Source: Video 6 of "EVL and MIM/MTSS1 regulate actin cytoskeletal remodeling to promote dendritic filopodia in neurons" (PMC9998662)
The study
The authors culture cortical neurons from embryonic mice and ask how actin regulators, including the Ena/VASP protein EVL, act in dendritic filopodia, thin actin-rich protrusions from dendrites.

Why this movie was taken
It tests acute relocation of EVL with the optogenetic iLID system, in which 488 nm light makes a tagged protein bind reversibly to an anchor on the plasma membrane (CAAX-iLID) or mitochondria (MITO-iLID). All neurons are live EVL knockouts at day 11 in vitro. Five columns, left to right: EVL with CAAX; EVL with MITO; ΔEVH1 (EVH1 domain deleted) with CAAX; ΔActinPoly (no profilin or G-actin binding) with CAAX; ΔPFN (no profilin-binding site) with CAAX. Rows, top to bottom: merge of EVL construct (cyan) and LifeAct, an actin marker (magenta); the anchor, imaged only during stimulation; EVL construct intensity (rainbow, red highest, purple lowest) with LifeAct outline; LifeAct intensity. Imaged 5 min before, during (blue circle) and after light, every 5 s; printed clock 0 to 870 s. Scale bar 10 µm.

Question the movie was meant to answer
Does light change where each EVL construct sits, and do the protrusions' shape or movement change during or after it?

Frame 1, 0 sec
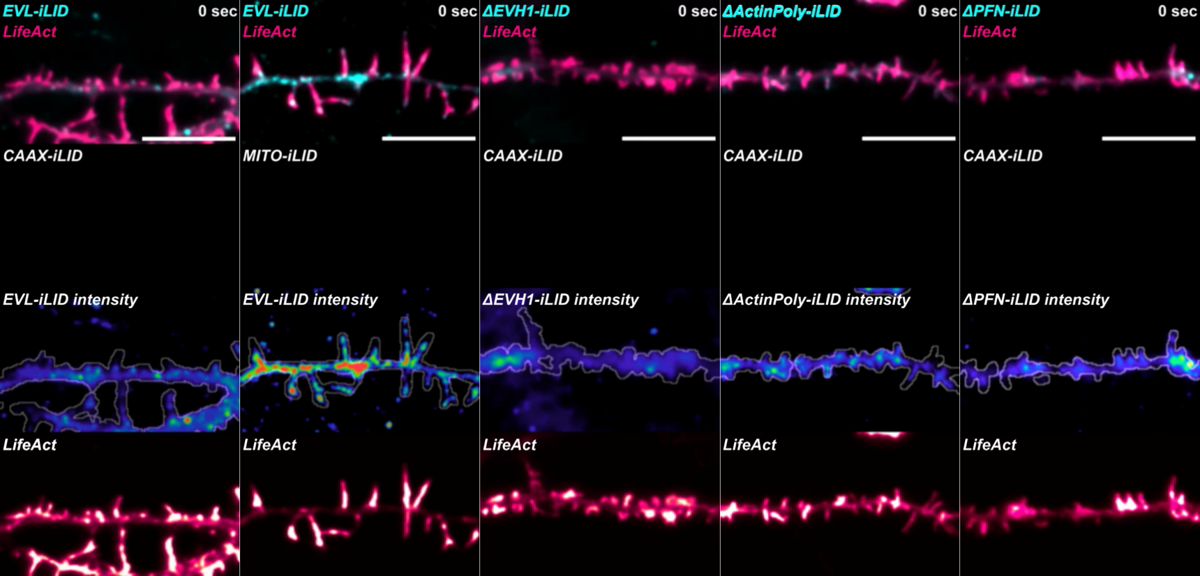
Dendrites of cortical neurons lacking their own EVL carry thin filopodia and stubbier protrusions, each supported by actin filaments that LifeAct reports. Ena/VASP proteins are known to work at filament barbed ends: the EVH1 domain docks them to partners, the profilin and G-actin sites feed monomers to growing filaments, and tetramers help bundle them. A filopodium's length reflects tip assembly balanced against retrograde flow and disassembly. Here, light will pull re-expressed EVL to the plasma membrane, where it could promote actin assembly, or to mitochondria, which could withhold it from protrusions. The mutants ask which interactions any response requires.

This is the dark baseline; the blank anchor row means only that the anchor is not yet being imaged. Actin is already concentrated in protrusions and sparse in the shafts, so these dendrites hold protrusions before any recruitment. Wild-type EVL in the CAAX neuron lies fairly evenly through shaft and protrusions, with a few puncta. ΔEVH1 stays mainly in the shaft and is faint in its one long protrusion, while ΔActinPoly and ΔPFN are patchy. In the MITO neuron, EVL already forms strong shaft patches, with puncta in protrusions; the patches may reflect dark-state binding to mitochondria or higher expression. Protrusion shapes differ between neurons, so each must serve as its own control.

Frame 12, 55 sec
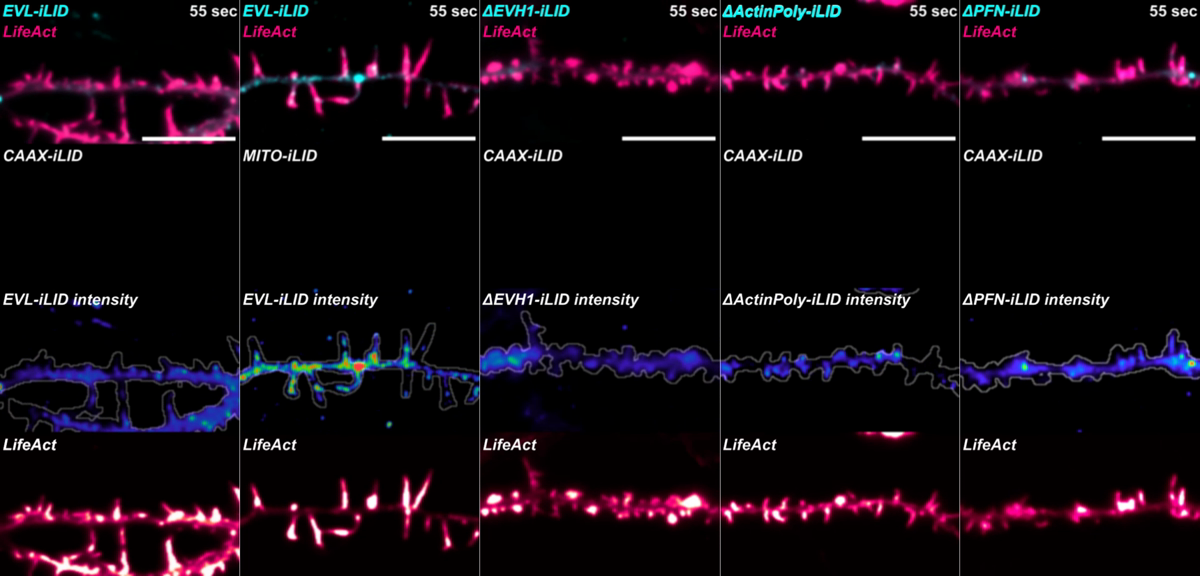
Still in the dark, the protrusions turn over their actin without a consistent change in length, which sets the baseline for judging the light response. LifeAct-rich spots in the ΔEVH1 neuron shift and become rounder within tens of seconds while its long filopodium persists, so actin remodels locally even with this mutant in place. In the MITO neuron, the protrusion beneath the shaft that bends back up toward it keeps its arched form; actin brightens along its arm and near its upper end, probably through local assembly inside an existing structure.

The strong EVL patch in that shaft compacts to a rounder spot, which could be a mitochondrion changing shape or an EVL cluster rearranging; without the anchor signal the two cannot be separated. ΔActinPoly and ΔPFN puncta brighten and fade in place, suggesting exchange or focus drift. EVL signal drops by roughly a third in the wild-type CAAX, MITO and ΔEVH1 neurons within this first minute, while ΔPFN barely changes. Bleaching could do this, or release of protein caught by light before imaging began. None of this reflects recruitment by the light period.

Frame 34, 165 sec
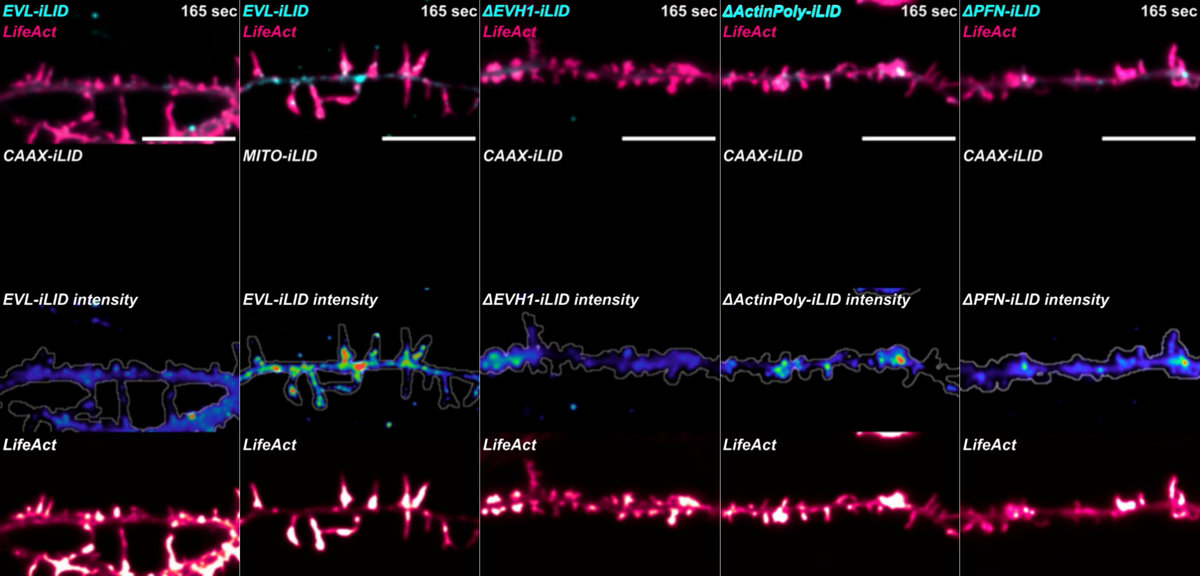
In the dark, the ΔActinPoly dendrite reorganises its actin. Toward one end, separate actin-rich protrusions broaden and by about 130 s form one thick LifeAct patch, which persists to 165 s. The mutant EVL concentrates in this patch and, less strongly, at a cluster of protrusions farther along the shaft. This mutant should keep its EVH1 domain, filament-binding and tetramerisation regions, so it could be held there by partners or filaments without delivering monomers. Other actin assembly factors, perhaps Arp2/3, probably build the patch. A thicker structure would also raise both signals, so enrichment per filament is unproven.

Elsewhere remodelling is smaller. The ΔEVH1 neuron keeps its long filopodium, with the mutant mostly in the shaft. In the MITO neuron, EVL remains in shaft patches but also forms strong puncta in protrusions, so any dark-state capture is incomplete. Such spontaneous rearrangement means a single protrusion swelling under light would not by itself show a response.

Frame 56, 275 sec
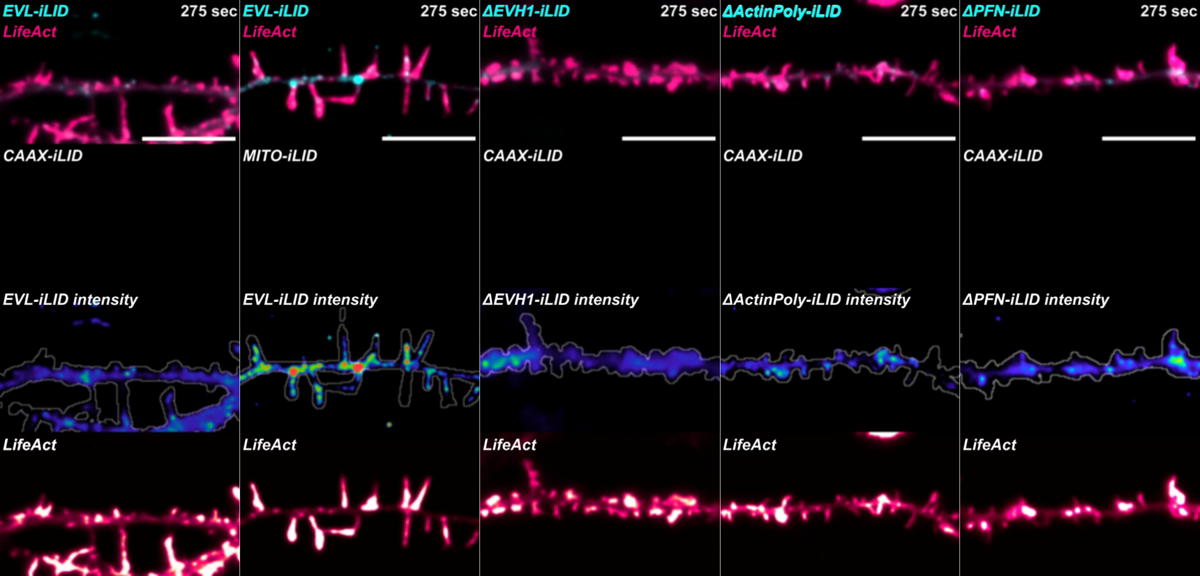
The ΔActinPoly dendrite gives back the thick actin patch it built, completing a spontaneous rise and fall in the dark. Mutant EVL loses its strongest enrichment by 185 s, while LifeAct stays bright there past 200 s; by 275 s the patch is smaller and irregular, with short protrusions. The mutant probably exchanges off while filaments remain and then disassemble or disperse. That ordering argues mildly against thickness alone setting its earlier enrichment, although saturated LifeAct could hide early thinning.

In the MITO neuron, a second EVL focus strengthens in the shaft by about 200 s and persists, while EVL near some protrusion ends weakens. Dark-state capture on mitochondria or clustering could explain this. Its protrusions nevertheless remain actin-rich, and the bent one keeps its arched arm beneath the shaft. ΔEVH1 stays mainly in the shaft, and wild-type EVL in the CAAX neuron shows no relocation. Foci come and go, but total construct signal in the CAAX neurons stays level, so a later sustained rise would stand out.

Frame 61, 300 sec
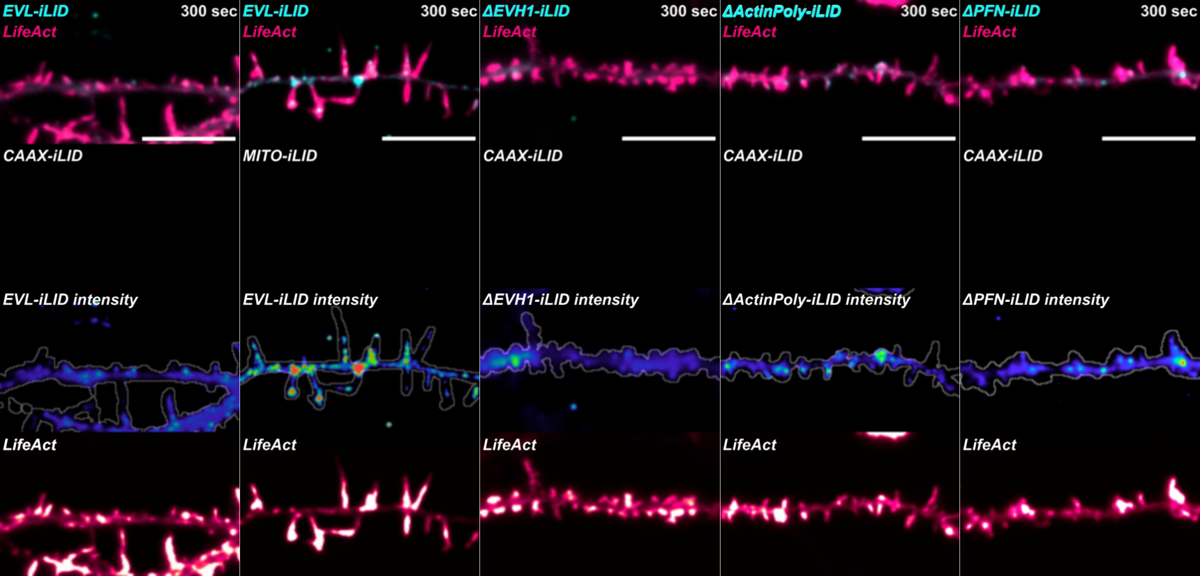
The five neurons reach the end of their roughly 5 min dark baseline with no coordinated change in EVL or protrusions, and the anchor is still not imaged. Most protrusions keep their length and position over these 25 s, so filament assembly and loss probably stay close to balance.

ΔActinPoly still moves on a faster scale. One compact focus appears near an end of the dendrite by 285 s, lasts about 10 s and has faded by 300 s without an obvious new protrusion. At the protrusion cluster farther along, the mutant remains concentrated while LifeAct thins into smaller pieces. The mutant's signal therefore need not follow local filament abundance, perhaps because partners hold it there, although focus drift could contribute.

In the MITO neuron, EVL keeps its shaft foci but also distinct puncta at protrusion ends, so the earlier weakening there was not lasting depletion. Wild-type EVL in the CAAX neuron remains diffuse, and ΔEVH1 mainly in the shaft. These are the distributions against which light must be judged.

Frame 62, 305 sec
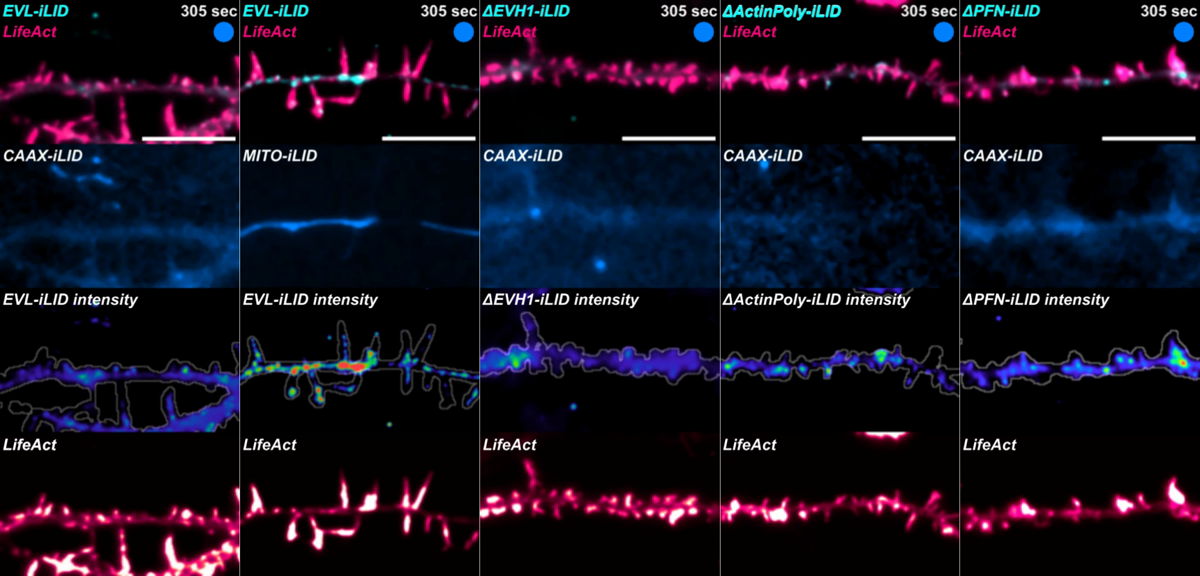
Within the first 5 s of light, mitochondria begin capturing EVL. In the MITO neuron, the round shaft foci give way to an elongated band that follows the newly imaged anchor, and EVL also lines the second mitochondrial stretch beyond the anchor-free gap. In HeLa cells, iLID recruitment to the membrane has a half-time near 5 s [PMC10393062], so freely diffusing EVL is probably caught first. EVL puncta in protrusions weaken unevenly and several remain, as expected if filament-bound or tip-bound EVL must detach before it can be trapped. The earlier foci lie along this mitochondrion, which favours some dark-state capture over unrelated clustering.

CAAX covers shaft and protrusions broadly but faintly, so recruitment there would be a subtle shift toward the edges. ΔPFN already brightens by about a third, just beyond its dark fluctuations, and ΔEVH1 edges up, reaching slightly farther along its long filopodium; wild-type EVL and ΔActinPoly barely change. This may be the first membrane capture, though one frame cannot show that it lasts. Protrusions keep their shapes, so EVL relocation precedes any visible actin response.

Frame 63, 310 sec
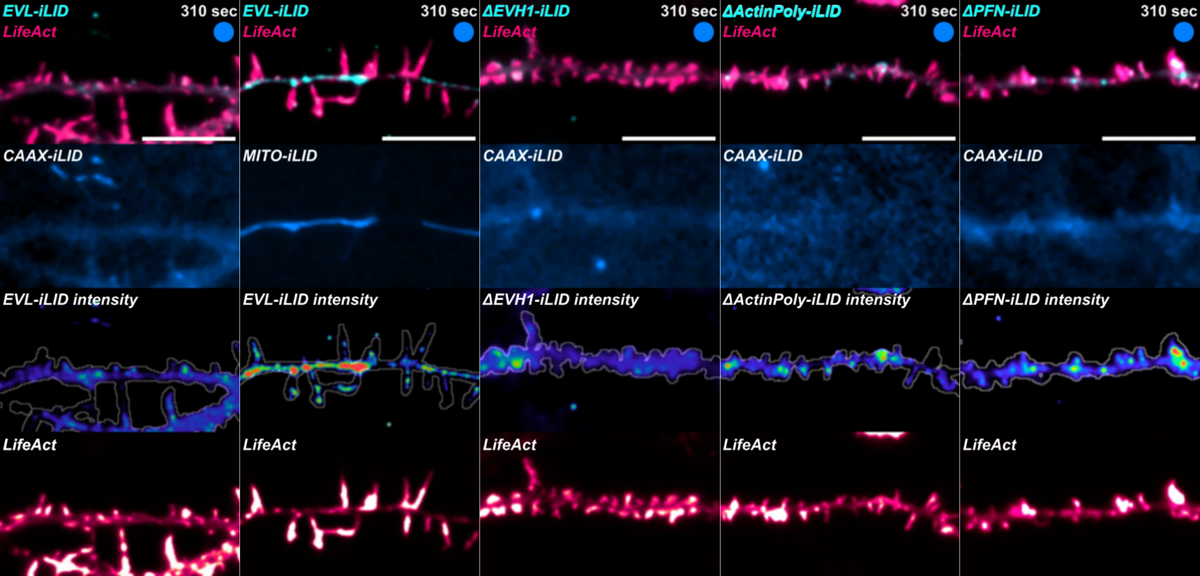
Mitochondria keep drawing EVL in, and the protrusions are now visibly losing it. In the MITO neuron, the patchy EVL of 5 s ago fills into a more continuous band along the longer mitochondrion, and the signal along the second stretch becomes more continuous too. Meanwhile, puncta in several protrusions dim, though weaker ones remain. This opposite change fits a shared pool: as free EVL is trapped, molecules leaving filaments or tips are probably caught before they can rebind. LifeAct still fills these protrusions and their lengths hold, so existing filaments outlast at least the first loss of EVL.

Under CAAX, the mutants now gain signal. ΔPFN is nearly twice its dark level and ΔEVH1 has risen by more than half, with ΔActinPoly just above its dark range and wild-type EVL not yet clear of it. LifeAct does not rise with them, which fits cytosolic protein starting to gather at the membrane. ΔActinPoly's anchor is barely above background, so its capture could be slower. Protrusion shapes remain essentially unchanged in all five neurons.

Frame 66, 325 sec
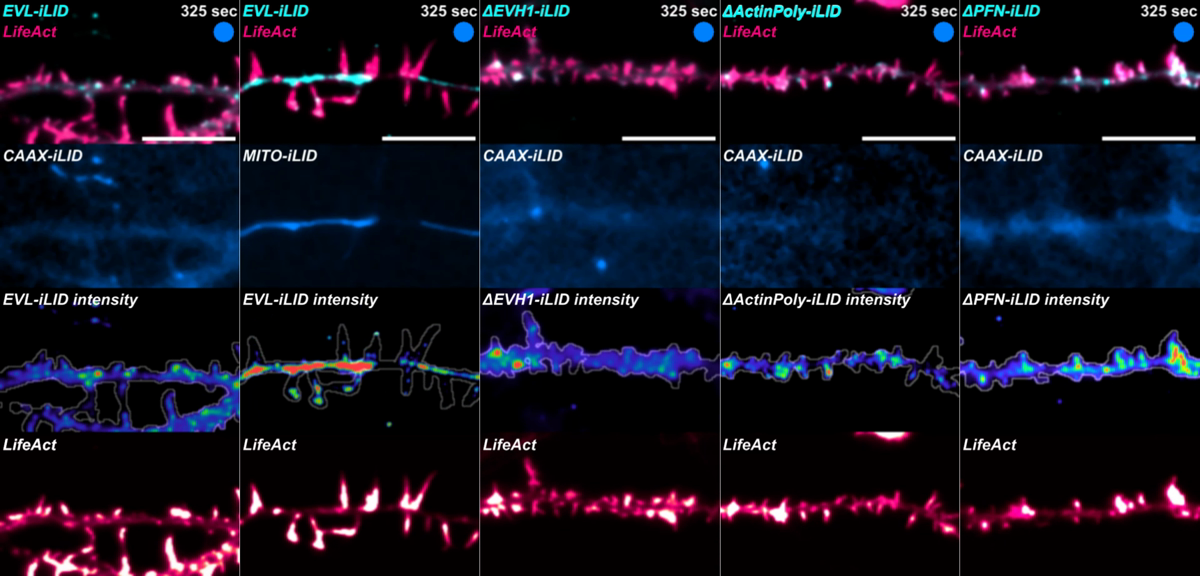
Membrane capture now shows in all four CAAX neurons: by 325 s, ΔPFN signal is about threefold and ΔEVH1 over twofold their dark levels, wild-type EVL and ΔActinPoly nearly twofold, without a matching change in LifeAct. CAAX probably draws cytosolic protein to membrane within the imaged plane, and ΔEVH1 responds because iLID bypasses its missing docking domain. The rise builds frame by frame; signal spilling from the light channel should appear in full at once.

The ΔEVH1 dendrite also begins to change shape faster: its outline now shifts over 15 s more than it did in the dark, so actin there may already be responding. The wild-type dendrite shows a smaller increase.

Mitochondria continue to accumulate EVL, the strongest signal now spanning more of the longer mitochondrion. Protrusions on the opposite side of the shaft from the bent one have lost most EVL, whereas foci persist in the bent one and its neighbour, probably a slowly exchanging, actin- or tip-bound pool. LifeAct still fills both sets, and lengths hold.

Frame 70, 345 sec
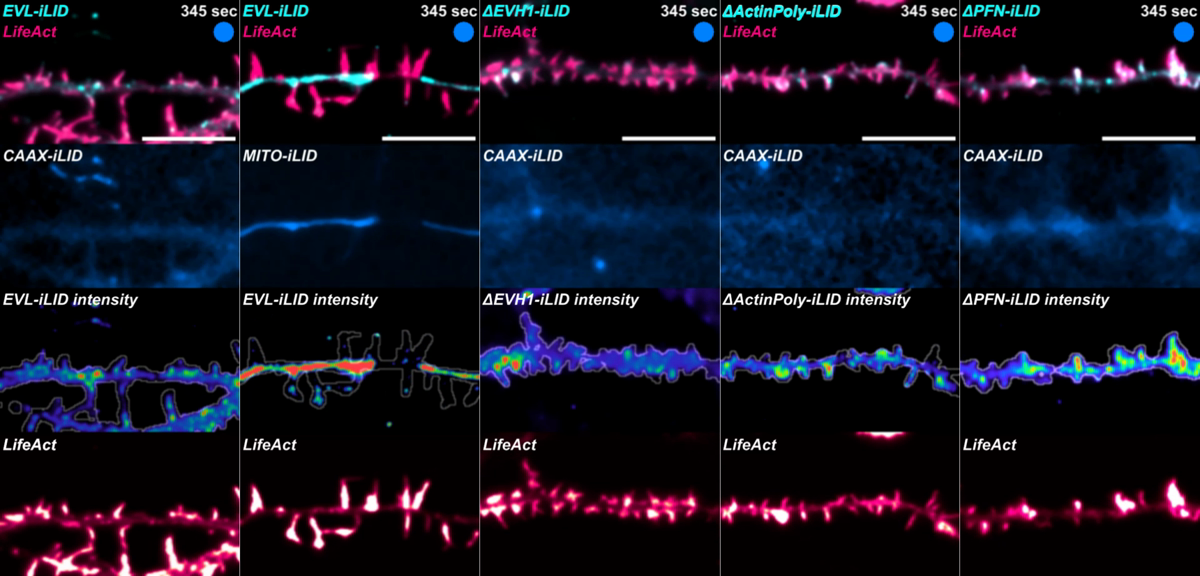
Membrane-directed EVL now changes how dendrites protrude. In the ΔEVH1 neuron, rounded, knob-like protrusions send out slender, tapered spikes from about 335 s, and its outline shifts over 15 s about half as much again as in the dark; the wild-type CAAX dendrite also moves faster. ΔEVH1 needs no docking partner once light places it at the membrane, so its remaining actin-binding regions probably drive this. ΔActinPoly argues that delivery alone is not enough: its signal has doubled, yet its outline moves no faster than in the dark. Its far protrusion shortens and regrows slightly, as in the baseline. ΔPFN, though strongly recruited, quickens only a little.

Mitochondria continue to drain EVL from the other neuron's protrusions. The second stretch now carries a thick EVL band, while the persistent foci in the bent protrusion and its neighbour shrink and dim, supporting a slowly exchanging pool. LifeAct still fills these protrusions, although some slender ends look slightly shorter, which tilt or focus could also explain.

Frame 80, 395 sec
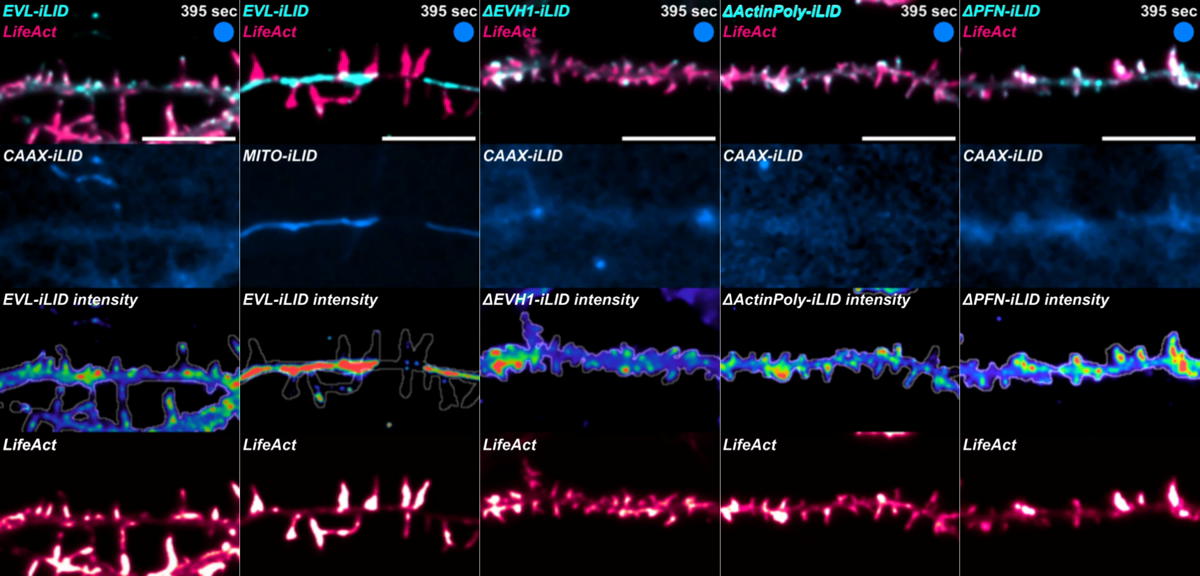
Mitochondrial capture of EVL is nearing a plateau, yet the protrusions outlast its loss. In the MITO neuron, the longer mitochondrion stays heavily loaded while the second stretch gains signal near the anchor-free gap. Most protrusions are now nearly empty of EVL, though a small focus persists in the bent one, consistent with slow exchange. LifeAct still fills protrusions on both sides and their lengths broadly hold. Existing bundles probably persist through crosslinkers and other assembly factors over about 90 s of light.

Under CAAX, all four constructs keep accumulating and now stand at roughly three to four times their dark signal. Wild-type EVL fills its protrusions and gathers at the tip of a slender one that rose from the shaft after about 365 s, as expected if tip EVL supports elongation. ΔEVH1 keeps its slender, mobile spikes. ΔActinPoly is recruited as strongly but its protrusions stay short and move at their dark rate, and ΔPFN foci strengthen in protrusions without clear lengthening. In the ΔEVH1 neuron, a bright CAAX spot passes by at 395 s without matching mutant enrichment; it may be a vesicle.

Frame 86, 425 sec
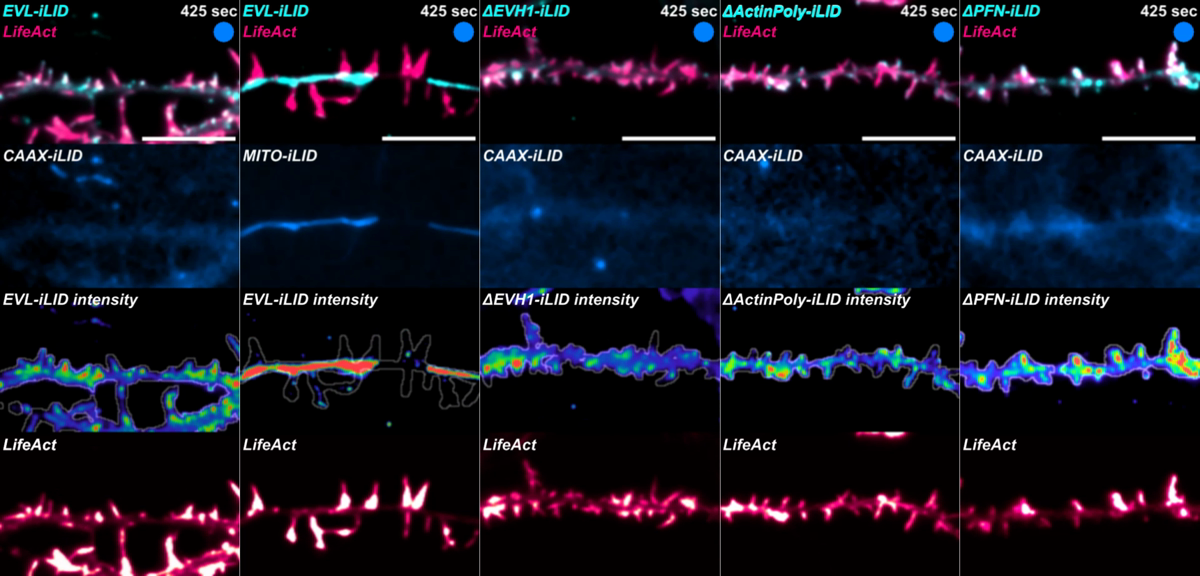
Mitochondrial trapping reaches the last resolvable EVL in the protrusions: in the MITO neuron, the small focus in the bent protrusion fades to a trace by 425 s, while both mitochondrial stretches stay heavily loaded. This fits the slowly exchanging pool proposed earlier, with bound EVL probably captured as it detaches. LifeAct still fills the protrusions after about two minutes of light, and most keep their length, so continued EVL occupancy is not needed to hold them up over this period.

In the ΔEVH1 neuron, a thin protrusion rises from the shaft toward the far end after about 405 s, one of many slender spikes that now extend and pivot there, with very little mutant inside it. The bright CAAX spot leaves within 5 s, as a passing vesicle would.

Wild-type EVL, still climbing under CAAX, lines shaft and protrusions and dots several slender tips. ΔActinPoly stays strongly recruited without faster movement. ΔPFN keeps its protrusion foci, and a small protrusion carrying the mutant emerges beneath its dendrite by about 420 s.

